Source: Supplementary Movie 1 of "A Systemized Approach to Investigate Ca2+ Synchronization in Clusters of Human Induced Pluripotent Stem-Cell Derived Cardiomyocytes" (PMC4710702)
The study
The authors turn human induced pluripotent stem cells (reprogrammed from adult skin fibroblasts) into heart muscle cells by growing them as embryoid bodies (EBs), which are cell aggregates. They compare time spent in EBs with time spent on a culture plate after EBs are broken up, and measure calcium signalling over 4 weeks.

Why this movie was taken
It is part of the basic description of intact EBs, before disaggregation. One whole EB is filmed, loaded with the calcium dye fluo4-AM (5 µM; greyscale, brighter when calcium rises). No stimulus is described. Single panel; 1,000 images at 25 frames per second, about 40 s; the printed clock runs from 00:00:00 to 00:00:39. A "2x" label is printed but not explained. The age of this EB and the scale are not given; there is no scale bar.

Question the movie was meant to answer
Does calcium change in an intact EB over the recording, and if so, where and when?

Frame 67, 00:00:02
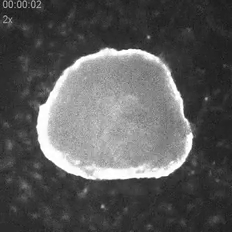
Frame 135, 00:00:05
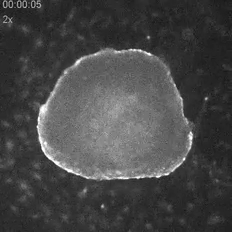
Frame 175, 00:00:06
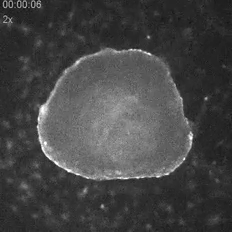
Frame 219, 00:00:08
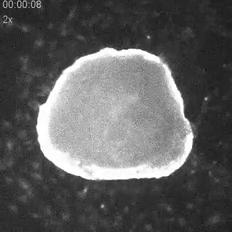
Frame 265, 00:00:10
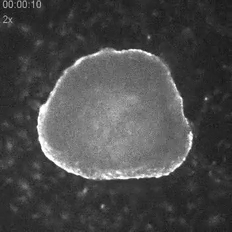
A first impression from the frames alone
About 0.4 s of local activity precedes near-simultaneous whole-EB firing, with no visible failures. Seen: a small shoulder patch rises alone (frames 29, 343, 485, 884). About 0.4 s later the rest of the rim and interior rise within about 0.1 s. The lead stays near 0.4 s although the beat interval shortens by about a fifth, and all seven shoulder rises are followed by a global beat. Established: a small source driving a large coupled load can have a long exit delay, but marginal drive commonly gives variable delay or dropped beats. Inference: either a long shoulder action potential supplies current reliably, or the shoulder is not the driver. It could be the first visible reporter of a slow depolarization shared by the whole EB, crossing its calcium threshold earlier than other cells. The two models predict different effects of removing the shoulder.

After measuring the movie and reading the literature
Two edge patches fire before the whole cluster
In one beating ball of human stem-cell-derived heart muscle, calcium rose first in one edge patch, then in a second, separate edge patch, and about 0.4 s after the first the whole ball fired, on all seven beats filmed; why it waits is not known.

The cause of this delay cannot be settled: ablation, voltage imaging and gap-junction block were not done, and no second calcium movie exists. What follows concerns one EB and seven beats.

A ball of human heart-muscle cells beats seven times while its interval shortens by a fifth. The first reader saw a patch on the upper-left shoulder light up about 0.4 s before the rest. This is real on 7 of 7 beats: the mean lead is 378 ms, about 400 ms with other thresholds, with no failures seen. None of 84 quiet-diastole control samples shows a comparable rise. Seven beats cannot exclude failure rates up to about a third.

Two parts of the observation need correction. The shoulder is not alone: a second, detached patch on the top bump fires after it and before the mass on 7 of 7 beats. The rim between them stays near baseline, though it rises slightly (0.6 to 3.7 grey) every time. And the lead is not shown to be independent of rate. It tends to shorten with the interval (p=0.09), and a constant and a proportional delay fit equally well. The time from shoulder to top tends to shrink while the time from top to mass grows (p=0.010 and 0.020), but without the first beat these weaken to p=0.07 and 0.14.

What makes the mass wait? A small source driving a large load can be slow: sinoatrial conduction before exit reaches 318-370 ms under adenosine, and pacemaker spheroids can drive surrounding muscle. The mass starts on the left side, which includes the shoulder's flank, and never earliest at the top patch (0 of 7). That favours the shoulder over the top as an exit, but by margins below the frame interval. A marginal exit should lengthen or fail at faster rates (established principle); here it does neither. Mutual entrainment of several automatic groups, or a shared depolarization with early reporters, fits the shortening and the sliding top patch. Against it, the mass shows no calcium rise before firing, although calcium need not show subthreshold voltage. Neither reading wins.

The supplement already says a top-left cluster precedes whole-EB events and calls it pace-making. Figures 1, 2, 5 and 6 and the calcium Results do not time it or mention a second patch. What is left is a measured example of a known kind: leading pacemaker clusters, two of them visible here. Ablating each in turn would decide.

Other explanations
(a) Serial relay shoulder to top to mass: order fits 7/7, but the sector holding the top patch (90-135 degrees) is the earliest main-mass sector on 0/7 beats and the legs vary oppositely; about 10%, a sub-case of driver. (b) Continuous visible slow propagation filling the 0.4 s: against, growth nearly stops by -160 ms and the intervening rim rises less than 4 grey, although that small rise is positive on 7/7; in-plane about 5%, hidden out-of-focus path not excluded. (c) Local calcium release in the patches without action potentials: not testable from calcium alone, about 10%. (d) Scattered light, motion, compression: against, bounded patches at fixed places on 7/7, no pre-phase motion, 0 of 84 controls comparable; under 3%. Scatter may explain the shoulder's second rise, so re-excitation is not claimed. (e) Warming or illumination over the recording: would shorten interval and lead together, but not alone lengthen the top-to-rest leg; time and interval are fully confounded here, so not excluded.

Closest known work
PMC4710702 (source, opened): nearest; same movie, shoulder lead stated in words. Left as new: the measured lead on 7 beats, the second patch, and weak evidence that the lead is not rate-independent.
PMC6864514 (opened, passages): TBX18 pacemaker spheroids driving rat ventricular monolayers, with reduced coupling and separation needed; same source-sink principle; engineered, rat, reports percentage of beats captured in the passages read.
PMC10760897 (opened, passages): human sinoatrial node; conduction time before exit about 75 ms at baseline, 318 ms (model) and 370 ms (heart) with adenosine; same kind of long exit delay; native node, drug-slowed.
PMC4244803 (opened, passages): review of node insulation and source-sink balance.
PMC5644063 (opened, passages): hiPSC pacemaker clusters with spontaneous fluo-4 transients that pace rat myocytes; no staged activation within a cluster in passages read.
PMC13134431 (opened, passages): review of mutual entrainment by phase resetting.
PMC12900431, PMC9780451, PMC8069964 (abstract openings only): phase resetting in hiPSC-CM spheroids; beat initiation without a dedicated pacemaker cell; hierarchy of pacemaker clusters.

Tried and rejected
Reopening Video 1 for the dropped frames was refused. Shoulder half-rise times were discarded because the two-step rise puts half level near the plateau. The first left-first map used saturating rim pixels, which bias the fraction of peak; it was replaced by unsaturated pixels, where the left side still leads but by small margins. Registration at peak contraction gave an implausible 20 px shift and was discarded. The shoulder's 50% decay (1680 ms) is no earlier than most of the rest (1600-1760 ms; saturated left rim 2640 ms), so a separate early-ending transient is not shown. Leaving out beat 1 weakens both leg trends (p=0.07, 0.14). Six intervals cannot choose between constant and proportional lead. The correlations of lead and legs with interval were not significant (p=0.21, 0.07, 0.21). Searches found no direct match for staged pre-activation in EBs.

